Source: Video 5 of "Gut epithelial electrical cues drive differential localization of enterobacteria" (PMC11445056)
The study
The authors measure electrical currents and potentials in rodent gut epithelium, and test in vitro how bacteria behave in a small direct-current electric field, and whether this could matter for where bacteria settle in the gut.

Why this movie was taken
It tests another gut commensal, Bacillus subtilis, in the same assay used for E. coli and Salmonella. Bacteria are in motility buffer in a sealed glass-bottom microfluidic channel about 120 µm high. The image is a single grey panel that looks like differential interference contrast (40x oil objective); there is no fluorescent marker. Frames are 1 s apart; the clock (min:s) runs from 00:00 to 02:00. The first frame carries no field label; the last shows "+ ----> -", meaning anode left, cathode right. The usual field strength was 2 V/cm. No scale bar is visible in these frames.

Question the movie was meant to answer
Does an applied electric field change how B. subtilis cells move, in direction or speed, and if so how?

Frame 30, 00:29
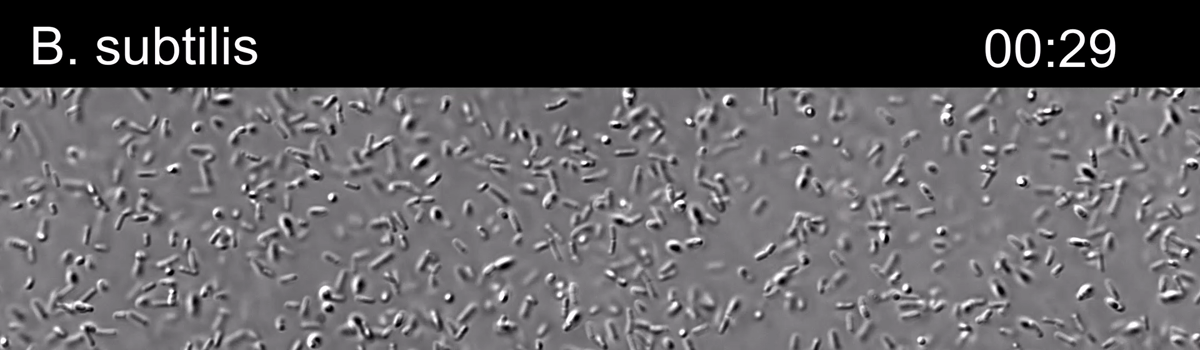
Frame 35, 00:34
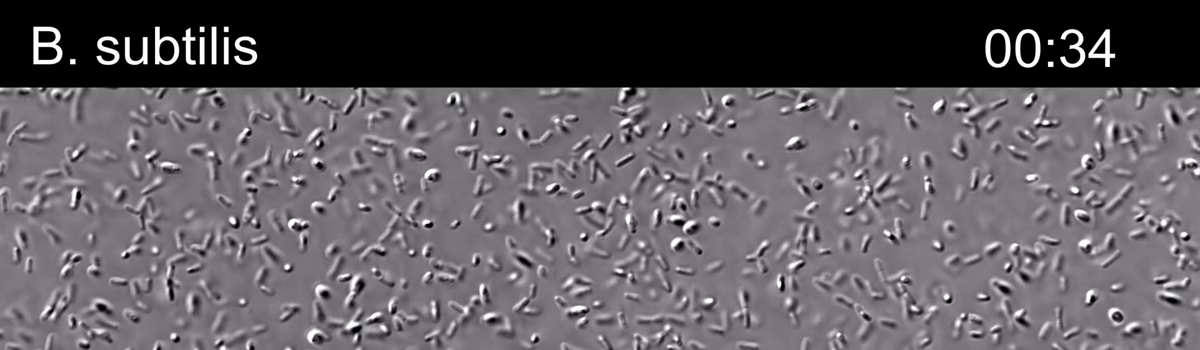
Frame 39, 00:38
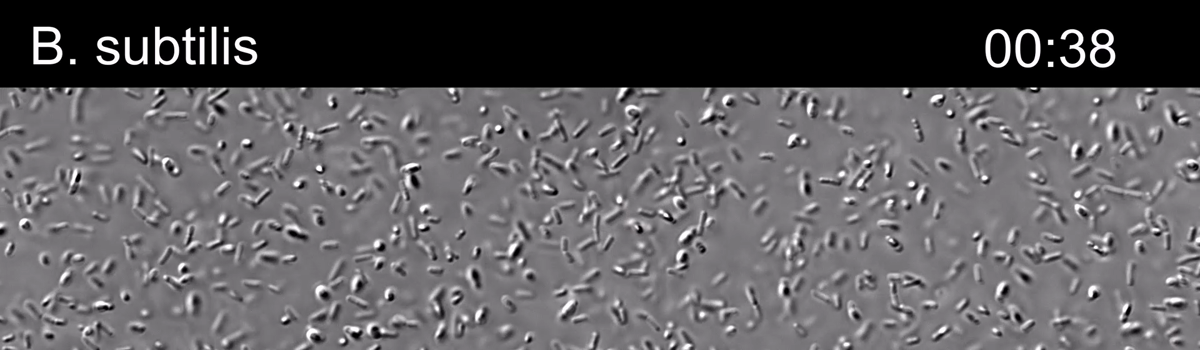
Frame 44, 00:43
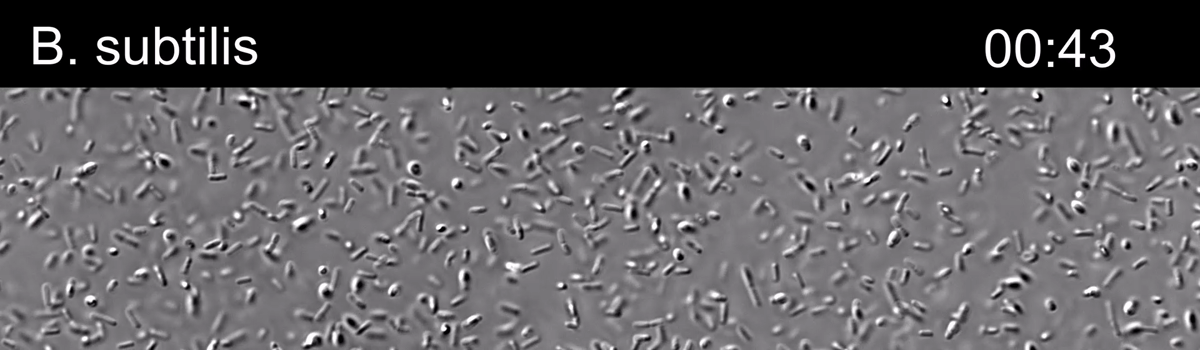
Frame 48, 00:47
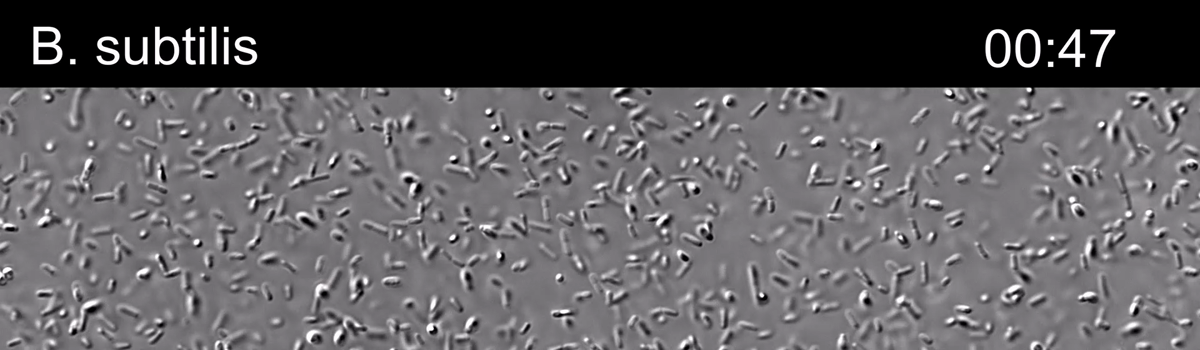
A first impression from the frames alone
A persistently round, refractile body acts as a built-in non-swimming tracer: it wanders before the field and creeps toward the cathode under it. In the sampled close-ups, a small bright round body can be tentatively followed from about 00:27 to 01:53. Up to about 01:02 it wanders along the field axis within roughly half a rod length and gains almost nothing. By 01:53 it lies about two rod lengths further toward the cathode, while the rods meeting at an angle beside it stay fixed. Its rate is close to the population mean in the notes (roughly 0.04 body length per second). It shows no runs, tumbles or change of outline, so it is probably not swimming. A non-swimming body that reproduces the whole population response is direct within-movie support for passive transport over steering. The notes inferred passive transport only from the average.

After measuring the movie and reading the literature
B. subtilis drifts under voltage, perhaps passively
A bright body proposed as a round non-swimming tracer is really a short rod seen partly end-on that drifts with the crowd toward the negative electrode; inert beads in the paper's control movie drift the same way but a flagella-less mutant does not, so passive carriage is likely but unproven.

Two tests limit this result. The flagella-less mutant in the same assay, which should be carried if flow moves every cell, shows no drift: 43 of 84 loose objects went toward the cathode. And my step-persistence test could not detect a 30% swimming minority in synthetic data, so I do not claim that all cells are non-swimmers. Killed B. subtilis, reversal and focal height are not available.

The bright body beneath the fixed V of rods is real and is one object, followed in consecutive frames from 1 to about 117. Along the field axis it moved 0.17 px/s before the field and 1.08 px/s during it, while stuck cells and the stage stayed put. The stills gave the right direction.

The description was wrong in three ways. The body starts as a tilted short rod, looks round from about frame 24, elongates again near 111 and defocuses; it is most simply a short bacterium seen partly end-on. It was not still before the field: it drifted about 35 px across the axis. Its own response is not distinguishable from Brownian wandering (p=0.076). One body cannot decide between transport and steering, and too few round bodies (4 off, 5 on) can be tracked to test them as a class.

The population gives a firmer answer about drift. Whole-field correlation, without linking, gives 0.13 px/s off and 0.91 on, beginning at the label; 60 of 80 long tracks went to the cathode with field on, 47 of 84 without. The correlation peak broadens about linearly with time in both phases, as diffusion does, so the bulk is not running. Rounder and longer tracks drift alike.

For cause, the best hint is the bead movie: 98-99% of 138 and 140 tracks go to the labelled cathode in the two polarities, and stop with the field off. CheB cells confirm the arrows. The text says beads went to the anode at specific focal planes and dismisses flow because chambers were sealed. Electroosmosis toward the cathode is standard along negatively charged walls; that a sealed channel recirculates is my inference.

The cathode bias itself is already in Extended Data Fig. 7. What remains is its timing and rate, a passive reading at about 0.55, and a mismatch between the bead file and the text. Beads and killed B. subtilis in the same channel, at several depths and with reversal, would settle it.

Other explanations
(1) Weak active cathodal bias of B. subtilis, or a motile minority pulling the mean, about 0.25: for, no drift in the fliC mutant and a persistence test too weak to exclude it; against, the bulk is diffusive and inert beads go the same way.
(2) Background convection or seepage coincident with switching, about 0.12: for, a y drift that reversed sign at field-on (-0.26 to +0.17 px/s) and drift that weakened from 1.09 to 0.73; against, x onset at the label, and bead drift reverses with polarity.
(3) Electrophoresis of the negatively charged body alone, about 0.05: wrong sign (established knowledge).
(4) Stage drift or display artefact, about 0.01: excluded by stuck cells.
For the single body, chance Brownian wandering is not excluded (p=0.076). A spore or bead is disfavoured by its rod outline; dead or alive cannot be told.

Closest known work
PMC11445056 (source, opened) is nearest: same movie, same cathode bias. Left as new: the frame-by-frame onset and rate of the B. subtilis drift, the passive reading, and the bead direction in the supplied file differing from the text.
PMC8247933 (opened, passages): electroosmosis review; flow along negatively charged walls runs to the cathode and electrophoresis slows negative species in microchannels. Same physics, no bacteria in this assay.
PMC11707311 (opened, passages): polystyrene and yeast in a PDMS microchannel under DC, net motion separated into electroosmosis and electrophoresis. Same kind of passive drift; different cells, channel, field.
PMC9069135 (abstract only, not opened): non-motile suspended B. subtilis show Brownian motion; no field.
PMC6456179 (abstract only, not opened): macrophage galvanotaxis; different cell.
Seven searches found no paper on passive drift of B. subtilis in a galvanotaxis assay; Adler's original work was not retrieved.

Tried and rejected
Round bodies as a class: only 4 (off) and 5 (on) never-elongated tracks, 0.16±0.40 and 0.42±0.09 px/s, too few for the test the first reader asked for; velocity against aspect ratio about 0. A shorter-track split gave round -0.14±0.18 off, 0.37±0.17 on (n=53, 65) and rods 0.20±0.07 off, 0.48±0.07 on (n=318, 353). Linked velocities are not used as absolute rates: synthetic 1.0 px/s was recovered as 0.47-0.90. Link-based absence of persistence (-0.08, 0.00) was withdrawn as evidence after its positive control failed. One script returned nothing and was rerun. Stage drift rejected. fliC residual motion is small (rms 12.7 of 35.1 raw), so many cells are stuck.

